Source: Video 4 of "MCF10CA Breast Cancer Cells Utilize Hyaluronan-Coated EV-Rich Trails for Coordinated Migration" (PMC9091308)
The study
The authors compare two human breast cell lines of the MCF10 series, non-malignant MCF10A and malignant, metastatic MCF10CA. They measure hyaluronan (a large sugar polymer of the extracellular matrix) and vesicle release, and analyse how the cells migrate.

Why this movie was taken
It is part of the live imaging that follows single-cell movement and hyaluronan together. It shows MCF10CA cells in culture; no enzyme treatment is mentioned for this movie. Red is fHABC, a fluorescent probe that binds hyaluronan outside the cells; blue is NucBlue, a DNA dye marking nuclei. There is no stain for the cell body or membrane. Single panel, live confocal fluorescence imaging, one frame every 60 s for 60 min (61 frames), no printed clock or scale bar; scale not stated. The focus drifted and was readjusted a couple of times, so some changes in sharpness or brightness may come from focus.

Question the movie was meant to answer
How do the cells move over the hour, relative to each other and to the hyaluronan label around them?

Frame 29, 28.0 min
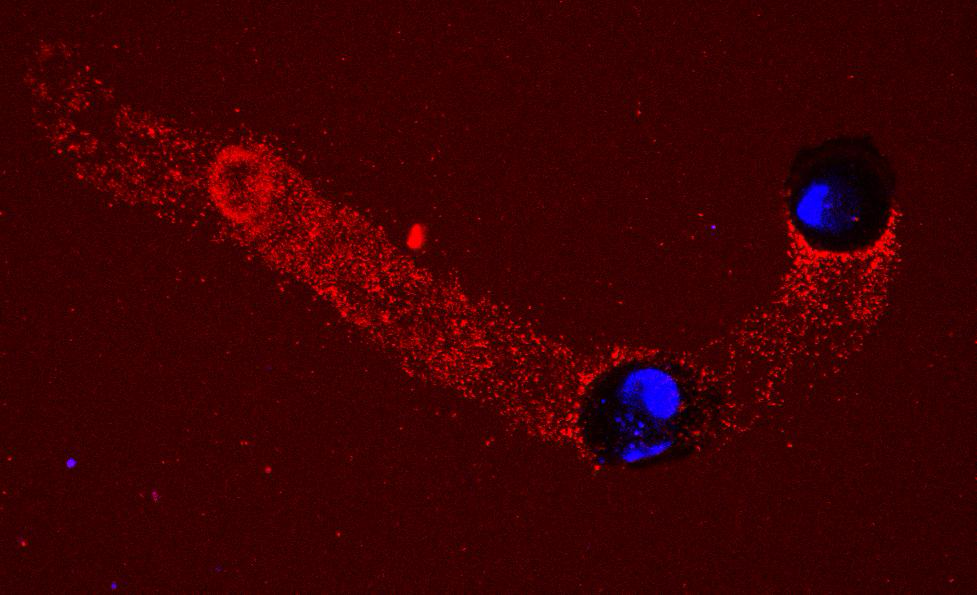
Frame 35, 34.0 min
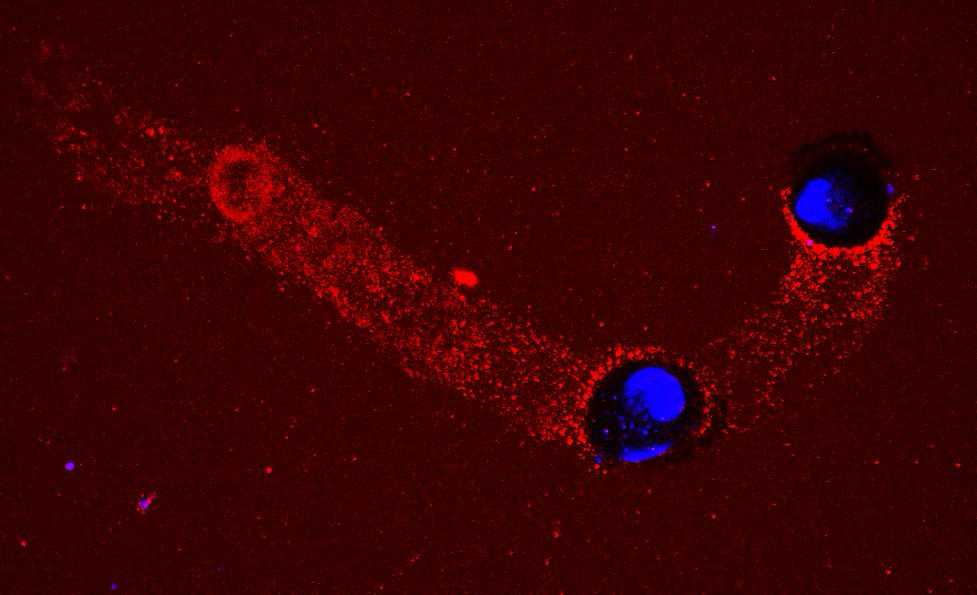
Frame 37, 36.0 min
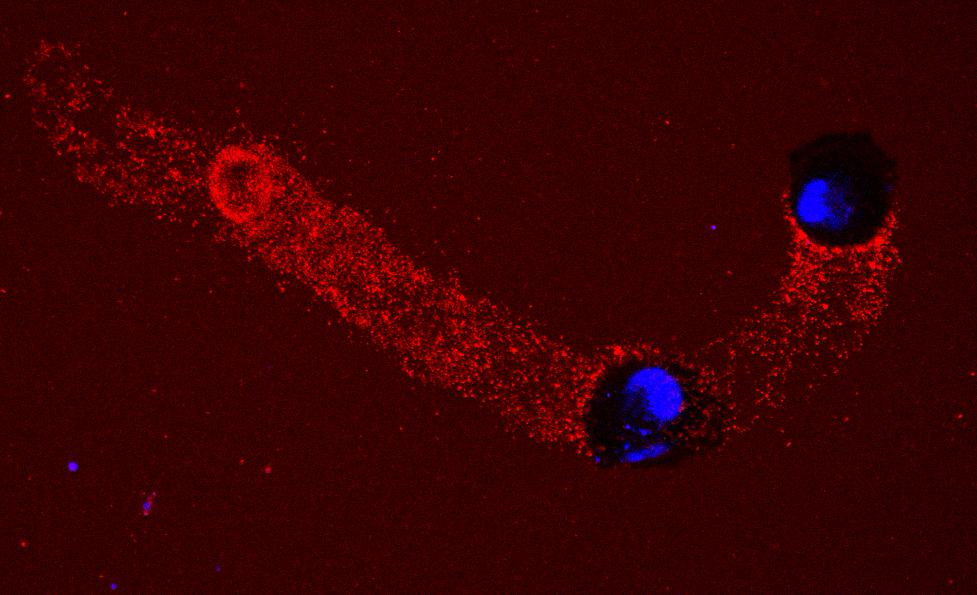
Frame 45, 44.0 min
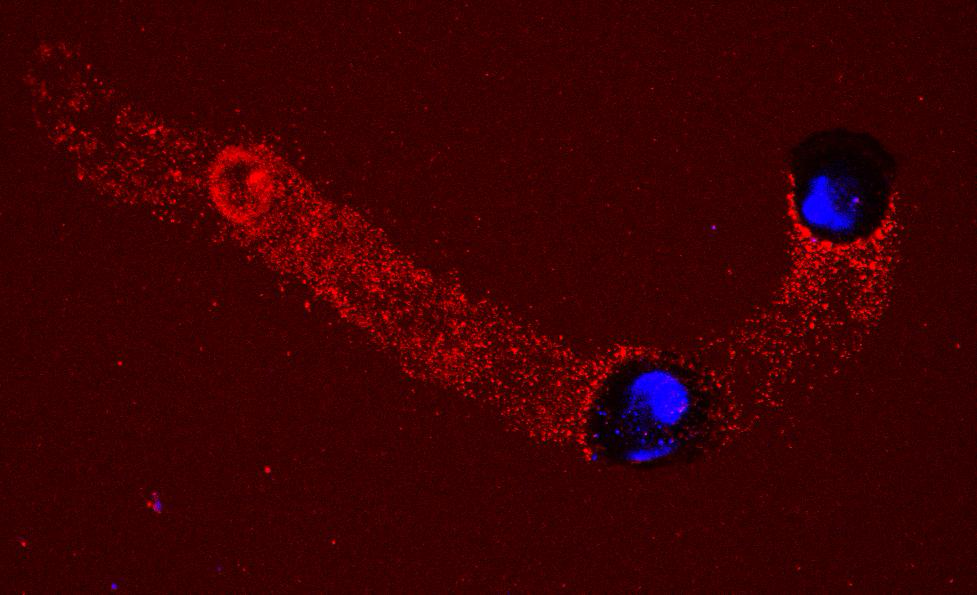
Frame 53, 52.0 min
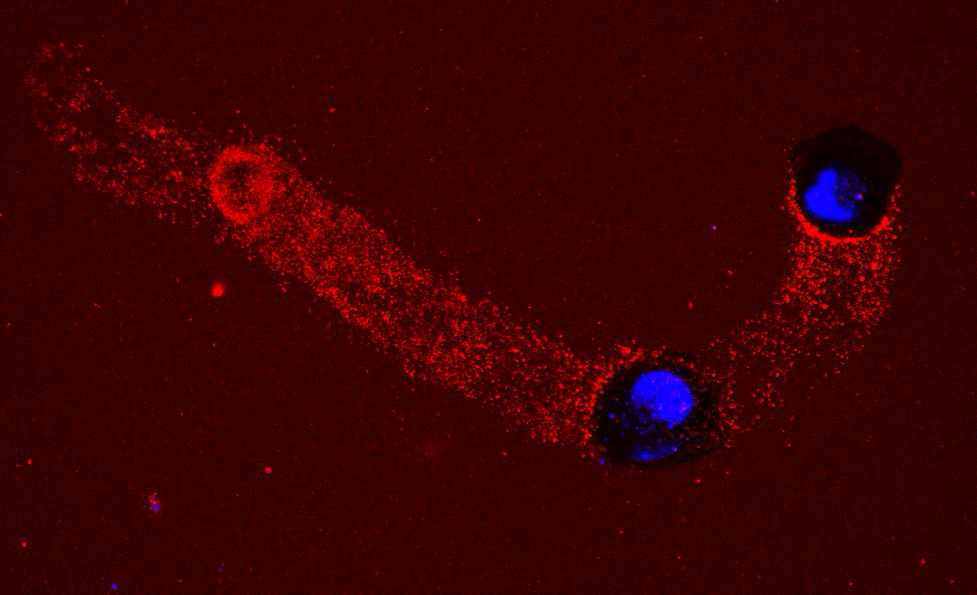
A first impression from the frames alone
A NucBlue body appears to be left on the substrate as the middle cell's rear withdraws, gaining hyaluronan signal as it is exposed. From about 24 min a small NucBlue-positive body near the trailing corner seems to keep its place while the round nucleus and rear move on. It lies just within or at the cell outline at first. By 56 to 60 min it sits at the pointed trailing tip, is double-positive with fHABC, and has a second body beside it. This revises my summary, which said it rides with the cell. Inference: DNA-carrying material may be released into the hyaluronan track at a retracting rear. The late double signal could mean that the probe reaches it only once uncovered. Alternatives are old debris the cell passed over, or a higher focal plane adding overlapping coat signal.

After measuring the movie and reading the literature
Blue speck stays at cell's pinned rear corner
In one crawling breast cancer cell, a speck about half a micrometre wide that carries the blue DNA dye holds its place at the trailing corner while the nucleus moves about 2 micrometres on, but that corner of the cell is itself pinned for most of the time and the speck is never seen to come clear of the cell.

Two things the claim needs cannot be tested here: whether the speck is outside the membrane, and whether it contains DNA. There is no membrane dye, z-stack or DNA-specific control, and the evidence is 1 body in 1 cell.

The speck itself is real. From frames 19-21 a compact NucBlue-positive body, about half a micrometre wide by the bar in Fig. 5B, sits at the lower trailing corner of the middle cell and can be followed to frame 61. Relative to the hyaluronan track it has little net displacement, while the nucleus advances 21 px, about 2 um.

The step from 'keeps its place' to 'is left on the substrate' is not shown. Higher up, the rear margin advances about 20-25 px, but at the body's rows it stands near x = 590 from frames 19-22 to about frame 49, even with the body masked. The corner is pinned, so an attached body would also stand still. The body wanders by several pixels, including 6-7 px forward in frames 44-53, whereas a fixed blue speck wanders by half a pixel. Its cell-facing side is in the cell's shadow through frame 58.

One result goes the other way. In frames 54-57 the margin draws level with the body and in 58-61 passes it, and the shadow beside it is gone in frames 59-61. Those last frames are at raised focus, so deposition beginning at the end is neither shown nor excluded.

It is unlikely to be old debris: the spot was under the cell and showed no blue at substrate focus earlier. Many similar blue puncta fill the cytoplasm, so one of these coming into the corner is the simplest reading. Two comparison bodies at cell edges, the leader's rear body and a faint one in Video_3, travel with their cells; neither is left behind.

Between frames 45 and 47 red on the body doubles with unchanged background and track. This precedes the local margin's movement, so uncovering is not its obvious cause; contact with adjacent granules is enough, though untested. The magenta of frames 58-61 accompanies a focus change in which other blue puncta redden too.

The passages and figures examined do not report the body. Vesicles left by migrating cells, with hyaluronan coats or mitochondrial DNA, are already described. This is at most a lead.

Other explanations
1. DNA body released onto the substrate, gaining probe once uncovered (first reader): about 14%. For: zero net shift; margin level with or past it in frames 54-61; matched-focus red gain. Against: the red step (frames 45-47) comes before the local margin moves (after about frame 49), it wanders on the ground, no clear separation, DNA not shown.
2. Migrasome or retraction-fibre vesicle at the corner with dye-positive cargo: about 16%. For: place, stationarity, and CD9 and hyaluronan vesicles in this line's trails. Against: no membrane stain; size at the low end of 0.5-3 um.
3. Old debris passed over: about 4%. Against: nothing blue there at substrate focus in frames 1-8 and 15-18 while a fixed blue speck was visible. A particle caught under the corner at 18-20 min: about 4%.
4. Focus or overlay artefact: rejected for the body (about 40 consecutive frames) and the frame 45-47 red step; accepted as a major part of the frame 58-61 brightening.
5. Compression ghost: rejected for the body; possible for faint red beside it.
The remaining about 2% is unassigned.

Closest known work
Nearest opened: PMC11473597 (opened in part), migrasome review: 0.5-3 um bodies left by migrating cells carry mRNA, damaged mitochondria and mtDNA. Same: nucleic-acid cargo left at a retracting rear. Differs: no hyaluronan. What would be new is a NucBlue body taking on hyaluronan label at a pinned rear; its release is not shown here.
PMC9091308 (opened, source): hyaluronan-coated EV trails of the same cells; nothing on DNA-dye bodies.
PMC8448080 (opened in part): EV shedding from protrusions, retraction fibres, migrasomes; hyaluronan-coated EVs.
PMC10826056 (opened in part): autophagosomes in glioblastoma migrasomes; discusses amphisomes as a source of extracellular dsDNA.
PMC11805505 (opened in part): amphiectosomes released en bloc, distinct from migrasomes.
PMC7244541, PMC8169445 (search entries only, not opened): tumour micronuclei and EVs; DNA in EVs.

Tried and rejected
Whole-field registration tracked drift up to about 2.5 px; local registration was used instead. A single rear-edge measure seemed to show the rear sweeping past the body and stopping at x = 605, close to a compression-block border, so the edge was remeasured row by row and again with blue pixels masked. The masked version kept the pinned margin up to about frame 49 but removed my first explanation, that the body's own red caused the late margin shift. Rows 459-464 in a check are noisier and have gaps. Granule auto-tracking gave SD about 1 px with a heavy tail, so the isolated blue speck was the jitter control. The leader's right-edge body was not counted because its visibility changes with focus. Searches on Hoechst use and rear retraction gave no direct match.

